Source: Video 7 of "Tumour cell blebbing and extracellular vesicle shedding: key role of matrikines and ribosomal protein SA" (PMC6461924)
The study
The authors treat cultured human tumour cells with elastin degradation products (EDPs, soluble fragments made from purified bovine elastin). They examine what these fragments do to cell shape, the cell surface and protein release, and which receptor and signalling pathways are involved.

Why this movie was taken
It goes with the part of the study on signalling and on whether treated cells undergo apoptosis. Live human HT-1080 fibrosarcoma cells stably expressing GFP-Hsp90 (green, reports where the tagged chaperone Hsp90 is) are filmed with EDPs present; the methods give 50 µg/mL. Imaging is by spinning disk confocal (63x objective, 0.5 µm z-steps), shown as one 3D-rendered view on a grid. There is no untreated control in this file. The printed clock runs from 0 to about 38 min over 99 frames, so about 23 s apart; the time since EDP addition at the first frame is not stated. Scale bar 20 µm.

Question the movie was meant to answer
How do the shape of EDP-treated cells and the location of the GFP-Hsp90 signal, in and around the cells, behave over time?

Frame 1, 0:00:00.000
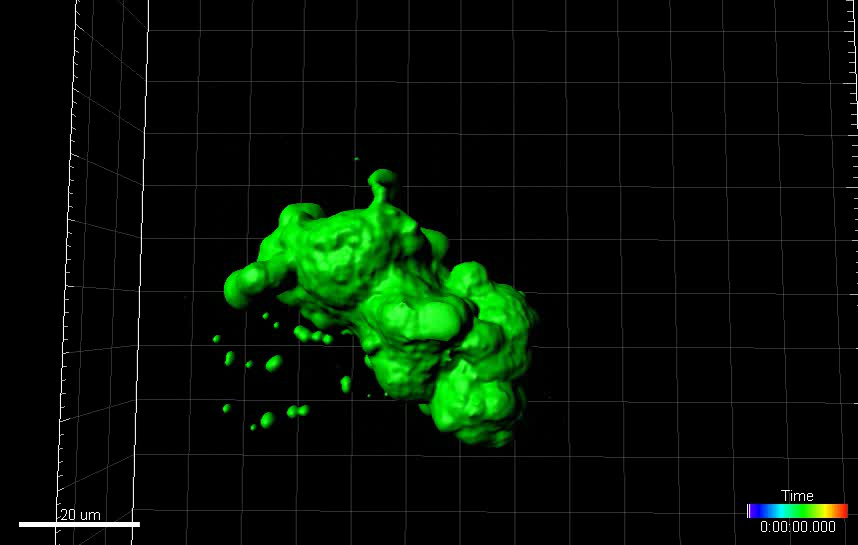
HT-1080 cells are fibrosarcoma cells that usually spread and crawl on a flat surface, but they can also round up and bleb. Hsp90 is an abundant, mainly cytosolic chaperone that folds and stabilises client proteins, including many signalling kinases, and tumour cells can also release some of it. The GFP-Hsp90 signal therefore fills the cytoplasm and roughly outlines each cell. The experiment asks whether EDPs, acting through surface receptors, change cell shape and send Hsp90 outward, and whether such cells are dying.

The cells are already contracted and blebbing: a tight group, probably of several cells, carries rounded lobes roughly 4–8 µm across and one knob on a narrow neck. In blebbing generally, actomyosin tension raises internal pressure, membrane separates from the cortex, and cytosol flows in; GFP-Hsp90 inside the lobes fits that. Beside the group lie separate GFP-Hsp90 bodies about 1–3 µm wide. They may be shed vesicles, but the short rows could equally be beads on retraction fibres or thin cytoplasm whose links fall below the rendering threshold.

One frame cannot tell reversible blebbing from apoptosis, nor, without an untreated control, tie this state to EDPs. Bleb retraction, fragmentation or loss of cytosolic signal would help discriminate.

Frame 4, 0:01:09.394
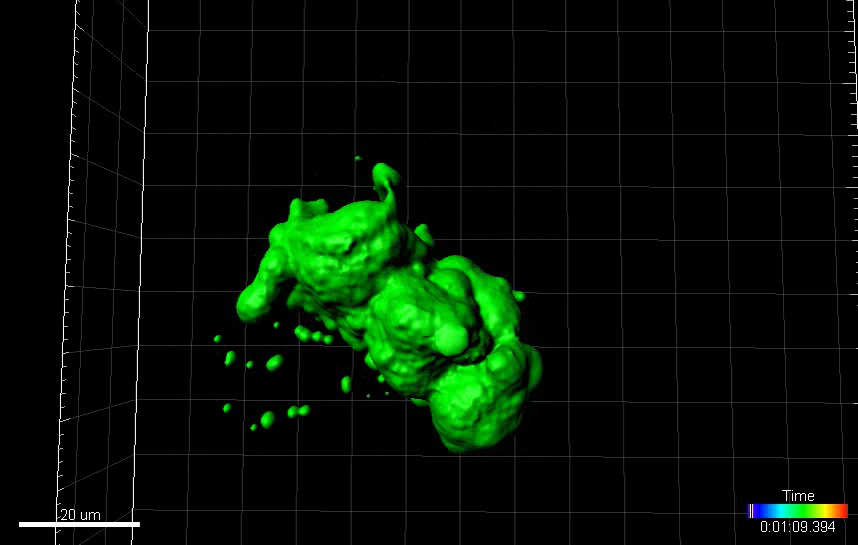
The cells are actively blebbing, with lobes remodelled within tens of seconds. The lowest cell loses its cluster of lobes and becomes a smoother ball within about 45 s, then bulges again on its outer side. On the middle cell, the prominent bleb shrinks from about 8 to 5 µm across, while a new lobe rises beside it. In other blebbing cells, actin and myosin reassemble under the detached membrane and pull it back as pressure opens another weak spot. That probably happens here, implying a working, ATP-supplied cortex. It argues against cells already dead, but early apoptotic cells can bleb this way too.

Not all protrusions cycle: the sidearm persists while swinging and shortening slightly, and the knob stays attached as its neck thins. Most separate GFP-Hsp90 bodies stay in place, so they are probably stuck to the substrate, as retraction-fibre remnants or adherent vesicles. No clear new release of a large Hsp90-containing body is seen.

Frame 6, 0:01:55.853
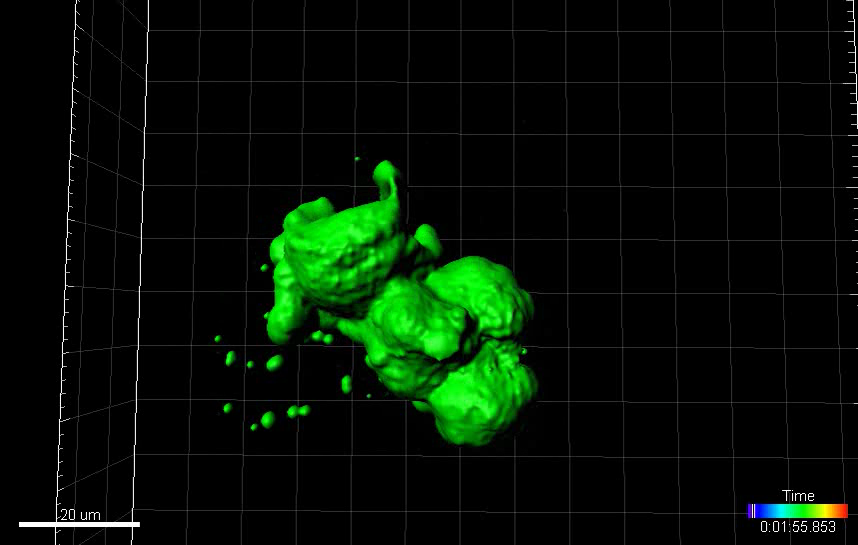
The cells keep cycling through blebbing, and the furthest outer part of the group shows it most clearly. The narrow, curved lobe behind the middle cell first becomes lumpy, then swells within about 23 s into a smooth dome more than 10 µm across. The lowest cell roughens into small bumps and then rounds again, while its lobe facing the dome shrinks to a crumpled patch. In other blebbing cells, smooth surfaces mark pressure-driven expansion and wrinkled ones mark actomyosin pulling membrane back. Cytosol displaced by contraction may therefore be refilling weak spots elsewhere, although the dome could also be a neighbouring cell turning into view.

The sidearm swings in against the upper cell and shortens, so it is mobile and not firmly anchored at its tip. Two tiny GFP-Hsp90 bodies appear along that flank, perhaps left behind or uncovered, while one larger bead nearby disappears, perhaps reabsorbed or dropping below the rendering threshold. Most others stay put. The cells neither fragment nor lose their cytosolic signal.

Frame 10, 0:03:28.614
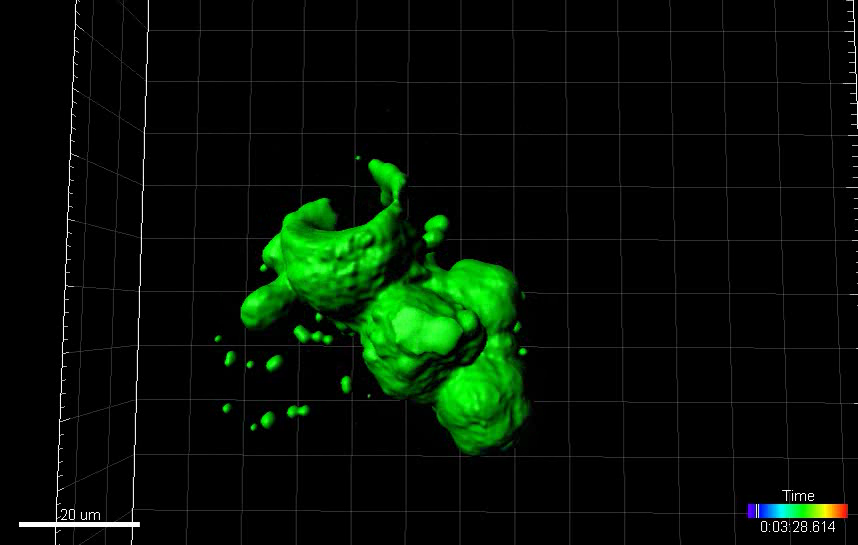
The middle cell completes most of a bleb cycle. A wedge-shaped lobe bulges toward the dome within about 23 s, contracts to a block, crumples, and about 70 s after appearing leaves only a small rounded lobe. This probably reflects cortex rebuilding and contraction, and supports a still-working actomyosin system, though it does not exclude early apoptosis. The dome also broadens, splits into lobes, wrinkles and ends smaller and smooth, so the outer edge of the group draws inward.

The upper cell hollows its outer edge, which was nearly straight: the middle of the edge sinks by about 4 µm between the base of the knob and the lobe on the opposite flank. In other adherent cells such inward arcs form where cortical tension pulls on an edge held between two adhesions (PMC8391736), so both processes are probably anchored, although a region without GFP-Hsp90 could look similar.

The protrusion between the upper cell and the dome looks cut off, then appears as two stalked fingers and finally as two beads. Thin cytoplasmic links can evidently fall below the rendering threshold, so visual separation alone does not prove Hsp90 release. The sidearm stays attached but swings outward about 5 µm, mostly in the last 23 s, and the more distant Hsp90 bodies stay put.

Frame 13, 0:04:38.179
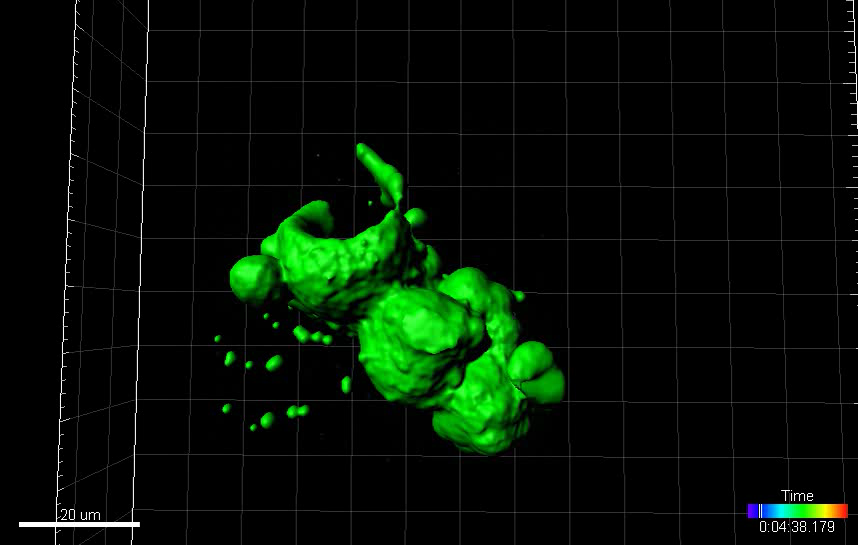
The lowest cell throws out its largest clear bleb so far. It first swells and smooths toward the dome, then within about 23 s a paired, smooth-surfaced bulge appears on its outer side, each lobe roughly 6–8 µm across. Over the same step its body becomes creased and the neighbouring dome shrinks to narrow, lumpy lobes. This fits contraction driving cytosol, with GFP-Hsp90, through a weak spot in the cortex, although the volume moved cannot be measured here and the dome may belong to another cell.

The sidearm rounds into a ball about 8 µm wide within 23 s and then holds that shape, so it probably behaves as a bleb on a narrow base; release is not shown. The knob behaves differently, lengthening by about 3 µm into a slender finger. The beaded protrusion regains a long stalk before its head draws toward the upper cell, again showing that apparent gaps can hide links. Distant Hsp90 bodies stay fixed, and the cells keep their cytosolic signal.

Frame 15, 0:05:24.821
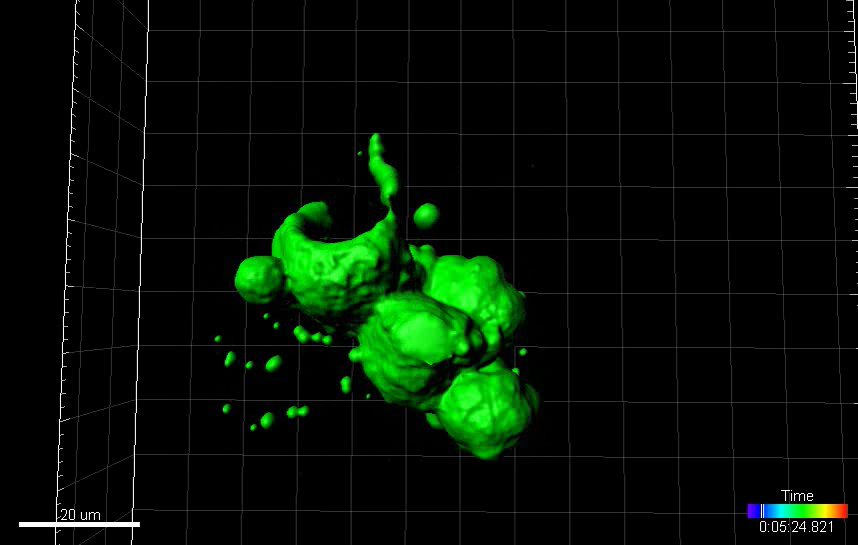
The lowest cell loses its paired bulge within about 23 s, leaving only a thin outer rim, then rounds into a faceted ball. As the bulge goes, the dome broadens from narrow lumps to about 12 µm. Contraction could be pushing cytosol from one into the other if they belong to the same cell, but a cleft opens between them in the second step, so two cells blebbing independently remain possible. Blebs often take longer than this to retract, so part of the bulge may have turned from view or thinned below the rendering threshold; no body of that size is seen floating free.

The beaded protrusion's stalk points toward its head, then shortens to a stub while the roughly 4 µm head stays behind. This is the best candidate yet for a shed Hsp90-containing body, though a hidden tether remains possible. Two tiny bodies where the bulge had been may be remnants, or merely uncovered. The slender finger swings upright and becomes beaded, while the sidearm's ball stays attached.

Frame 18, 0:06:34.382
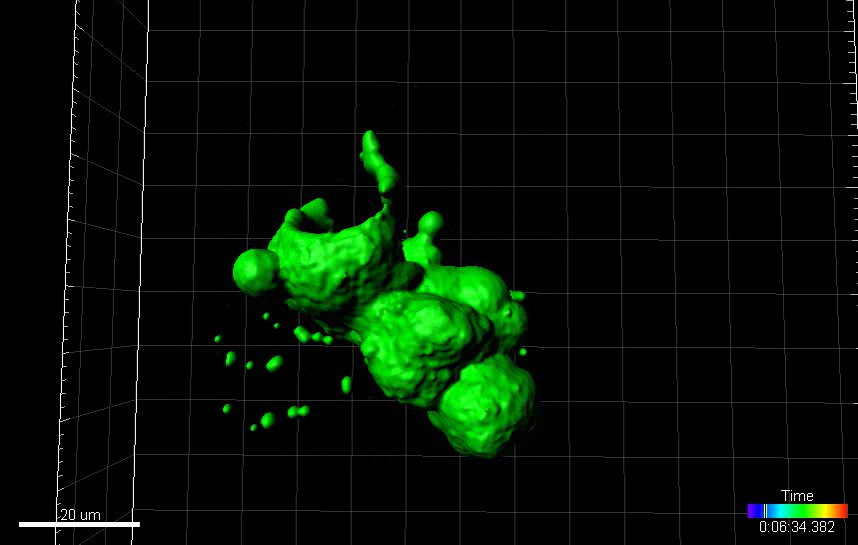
The shed-body candidate now looks still tethered. The roughly 4 µm head sits apart from its stub for about 45 s, then a neck joins them again as the stub rises toward it. That weakens my earlier reading of release: a thin cytoplasmic link probably dropped below the rendering threshold, though a free body touched again by the stub is possible. The slender finger's base also thins to a gap while the finger holds its position, so I would not call that severed either.

The middle cell changes from a smooth cap with small side lobes to a crumpled surface, mostly within one 23 s step. This fits cortex contracting after bleb expansion, although the flat, sharp-edged cap may partly be the top of the imaged volume. The neighbouring dome splits into two lobes, narrows, then spreads toward the upper cell. The lowest cell shifts and wrinkles without another large bleb. The cells retain their Hsp90 signal and do not fragment.

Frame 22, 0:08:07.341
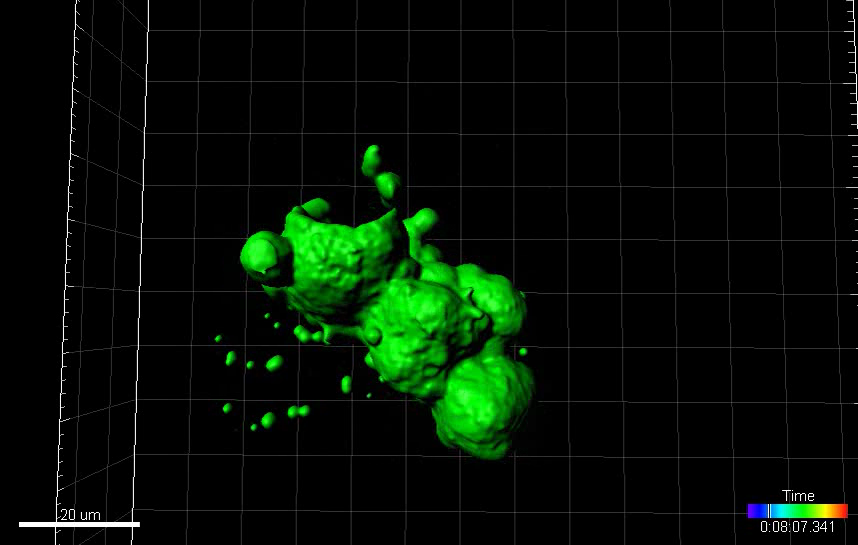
The cells keep blebbing, and the dome goes through a fast cycle. Its outer part crumples into a small separate lobe, refills within about 23 s into a smooth, sausage-shaped bulge, then divides into lobes again. This fits cortical contraction alternating with pressure-driven refilling. The middle cell's coarse folds give way to a finely bumpy surface with a bleb about 2 µm wide, while the lowest cell makes no large bleb.

The thin processes bear on Hsp90 release. The slender finger reconnects through a visible neck by 7:21, loses it again, and finally appears as two beads. Thin tubes can bead as membrane tension rises, but scission is not shown, because this neck has already vanished and returned. The head once suspected of being shed stays joined to its stalk, strengthening the tether reading.

Between the upper and middle cells, a thin strand now reaches the nearest row of Hsp90 bodies, suggesting that at least this row lies on a retraction fibre. The distant bodies stay fixed, and the cells retain their cytosolic signal.

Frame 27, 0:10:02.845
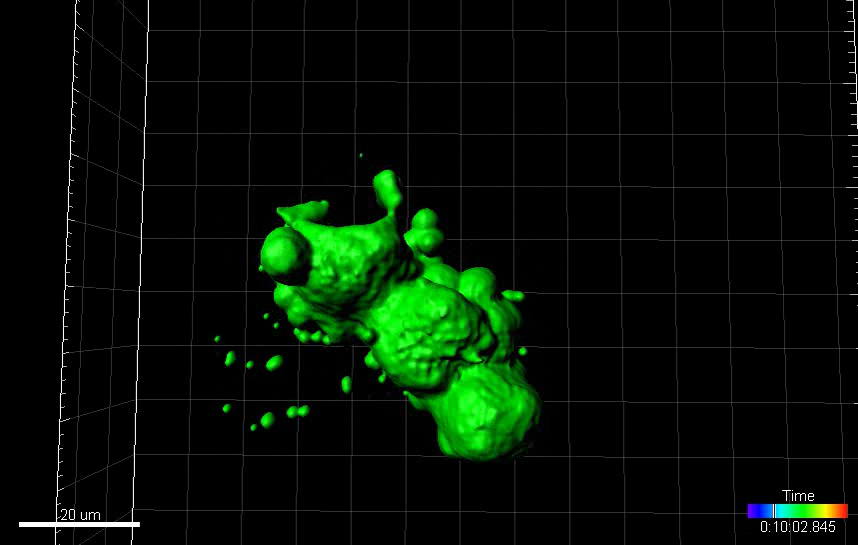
The upper cell is pulling its thin processes back in, which argues against the slender finger having been severed. Its two beads touch, regain a neck to the cell by 8:53, then merge into a single club, with the tip about 4 µm closer. A continuous membrane tube being reeled in, probably by actin or membrane tension, fits better than pinched-off vesicles. A tiny GFP-Hsp90 speck lies exposed beyond the tip, but a similar speck was there within about 1 µm at 0:00, before the finger reached that far. It is therefore more likely an older deposit, perhaps on the line of an earlier retraction fibre, than a fragment shed now. The sidearm's ball also draws in about 3 µm, while a new bleb rises beneath it.

The dome completes another cycle: it shrinks, swells smooth by 9:16, then splits into two lobes within 23 s. A small body sits where its outer edge had been, either left behind or uncovered. The stalked head appears separate until 9:39, then abuts a newly rounded lobe, so its tether remains unresolved. The cells stay intact and dynamic, without progressive fragmentation.

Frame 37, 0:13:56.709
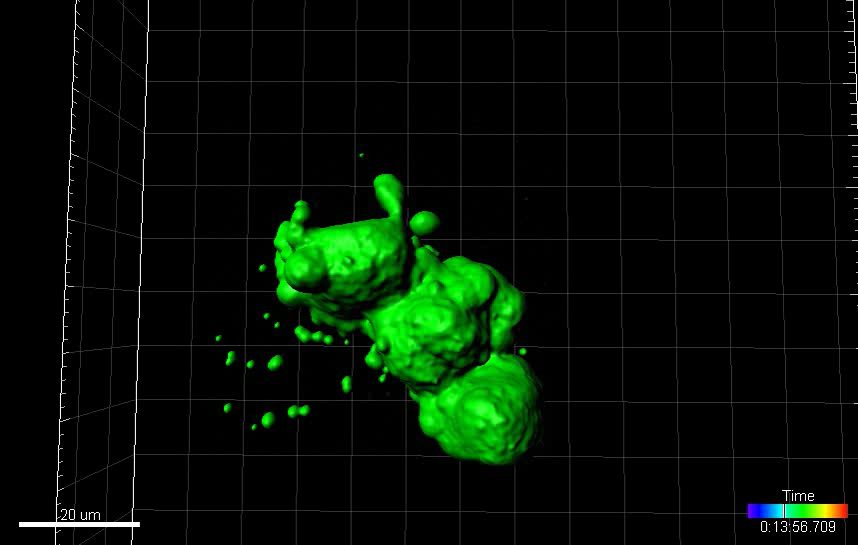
The cells throw out another large bleb within one 23 s step and take it back in the next. By 11:12 a smooth, arched lobe roughly 7 µm thick and 13 µm across rises between the middle cell and the dome; by 11:35 only a round lobe about 6 µm wide remains there. While the arch is out, the dome is small and the middle cell rough, so contraction probably drove cytosol and GFP-Hsp90 through a weak spot before it drained back. Its shape may be exaggerated by movement during the z-stack. The lowest cell also bulges toward its inner side by 11:59, loses the bulge by 12:45, then raises a smaller one.

The upper cell draws its sidearm ball about 4 µm inward, while the flat process behind it becomes upright and beaded and small lobes cover that flank. The last slight hollow in its outer edge straightens by 12:45, as expected if one of the processes that held the edge has let go.

The once-stalked head now sits apart for about three minutes, longer than before, yet barely drifts. Shedding is again plausible, but a thin tether or adhesion could hold it. Continued bleb reversal, with cytosolic signal retained, still argues against terminal apoptosis.

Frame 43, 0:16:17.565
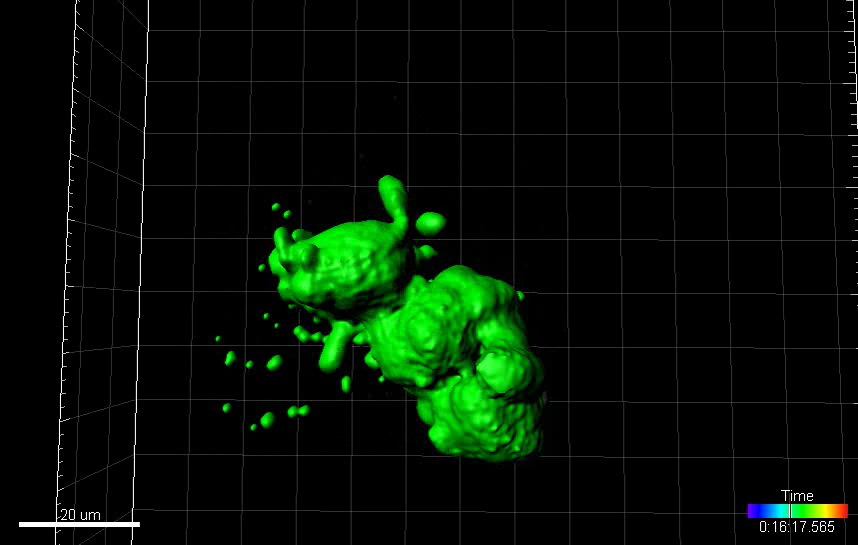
The cells produce two pressure-driven protrusions in the last 24 s. A smooth finger about 7 µm long and 3 µm wide appears beneath the junction of the upper and middle cells, pointing toward the fixed Hsp90 bodies. That speed and its thick, GFP-Hsp90-filled shape fit cytosol forced into a bleb or an existing thin tube better than a filopodium, though it may partly have swung into view. A rounded bleb about 7 µm across also rises between the lowest cell and the dome. The lowest cell, two-lobed at 15:30, is wrinkled by then, as if contracting, but which cell owns the bleb is unclear.

The upper cell largely reabsorbs its sidearm ball into the flank by about 15:07, so this cytosol was retained. The upright process shortens, leaving two small bodies near its former tip; earlier ones rejoined, so shedding is unproven.

The detached head shifts only about 1 µm. Continued retraction and regrowth, without fragmentation, still favours living, contractile cells.

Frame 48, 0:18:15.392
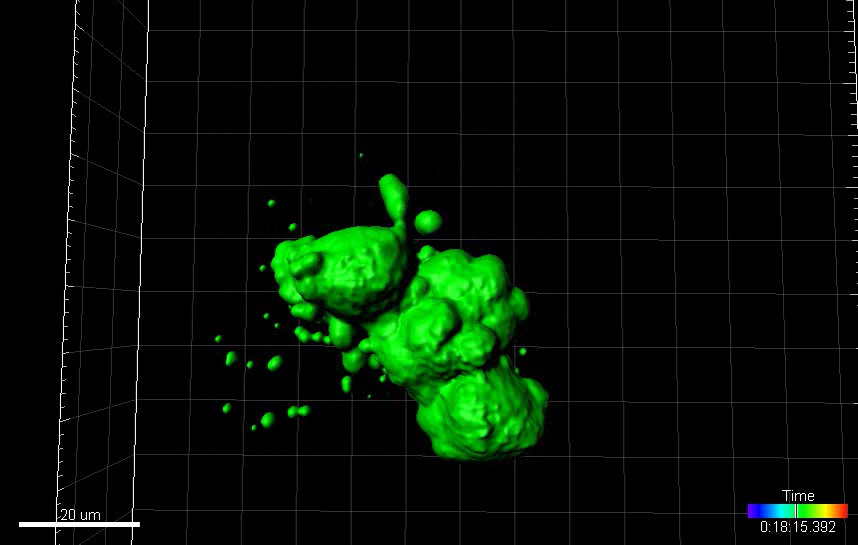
The cells keep cycling, and the recent protrusions are mostly taken back. The bleb between the lowest cell and the dome is gone within about 24 s, just as the lowest cell swells smooth and angular toward the dome. That fits the bleb draining into, or merging with, the lowest cell, though ownership remains unproven. The lowest cell then wrinkles, smooths again by 17:50 and re-wrinkles. The dome raises two round lobes by 17:27, which flatten within 23 s, and in the last step the middle cell raises a smooth bleb roughly 8 µm across, probably through a newly weakened patch of cortex.

The finger beneath the junction thickens, swings toward the middle cell and appears to touch one of the fixed Hsp90 bodies by 16:41–17:04, then shortens into two rounded pieces near the cells. The body neither moves nor clearly changes size, so it is firmly held and no uptake or transfer is shown; in this view the contact could also be overlap. The behaviour supports a transient, cytosol-filled protrusion, but leaves open whether its outer piece is connected.

The upper cell reabsorbs its upright process by about 17:04, leaving tiny Hsp90 bodies outside. The detached head becomes rounder without drifting away, consistent with a loosely held or shed vesicle. No cell fragments.

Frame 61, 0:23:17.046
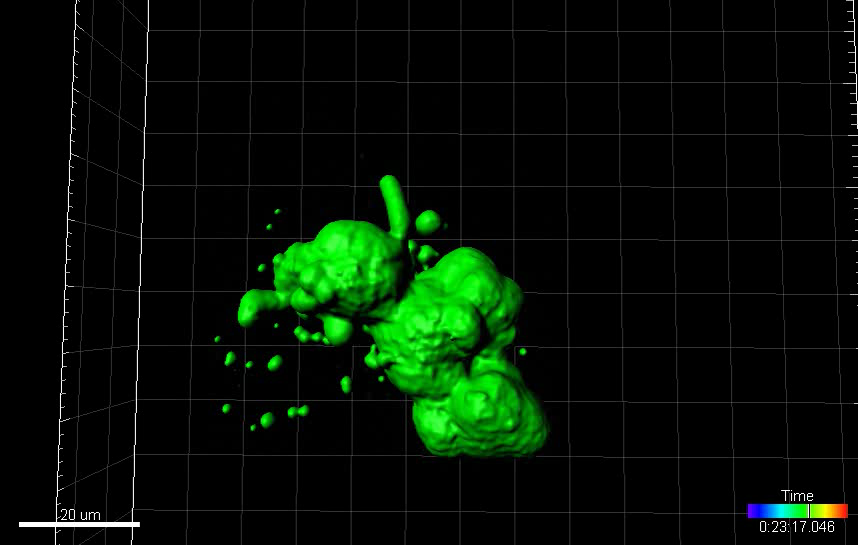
The upper cell now pushes out a new arm from the flank that had reabsorbed the sidearm. Within about 46 s, by 23:17, a curved process roughly 8 µm long with a rounded end appears on a narrow base, while the smooth, egg-shaped body becomes rounder and bumpier. This fits contraction forcing cytosol, with GFP-Hsp90, through a local weak spot, perhaps along an old membrane tube. The cell's club-shaped finger fills out at its neck into an even tube without moving its tip, further supporting continuity with the cell.

The middle cell leans a lumpy lobe more than 10 µm long toward the lowest cell at 19:25, draws it into small knobs within 23 s, shows broad smooth lobes by 20:58, then wrinkles. The lowest cell blebs repeatedly from the same inner side: lobes stand out at 18:38, 20:58, 21:44 and 23:17 and are mostly withdrawn between. One patch of its cortex is probably weakened, refilled and contracted again within one or two minutes.

The two tiny bodies left by the upright process converge, abut at 20:35–21:45 and part again, as beads on an unseen thread might, although loose bodies could also drift. The detached head stays put, still either shed or tethered. The distant Hsp90 bodies remain fixed and no cell fragments, which argues against advanced apoptosis but does not exclude an early stage.

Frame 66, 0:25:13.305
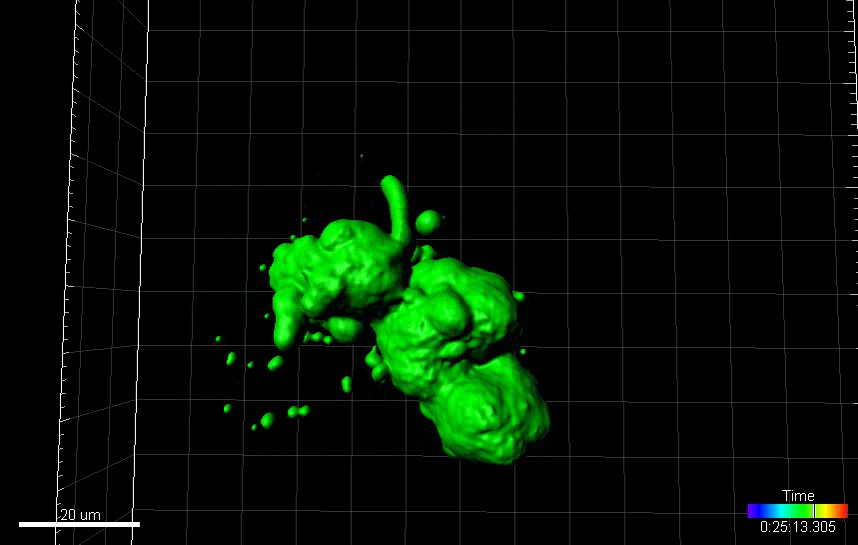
The upper cell keeps its new arm, which swings like a flexible, cytosol-filled process. Its end rounds into a ball about 4 µm wide by 23:40, joined to a smaller basal bead by a very thin neck, and tucks against the flank by 24:03. It then looks like a separate sausage at 24:26, but is joined to the flank again by 25:13, now pointing toward the fixed Hsp90 bodies. As with the earlier finger, a link too thin to render explains this better than scission and refusion.

The middle cell raises a round bleb about 6 µm across by 24:03. It is still out 70 s later and slightly broader, unlike the faster blebs before it, so cortex rebuilding or contraction under it may be slower. Meanwhile the dome shrinks and wrinkles. The lowest cell takes back its inner lobe within about 23–46 s, smooths and swells by 24:26, then creases again.

The club-shaped finger and detached head barely move. The cells remain contractile and unfragmented, with no clear new Hsp90-containing body released.

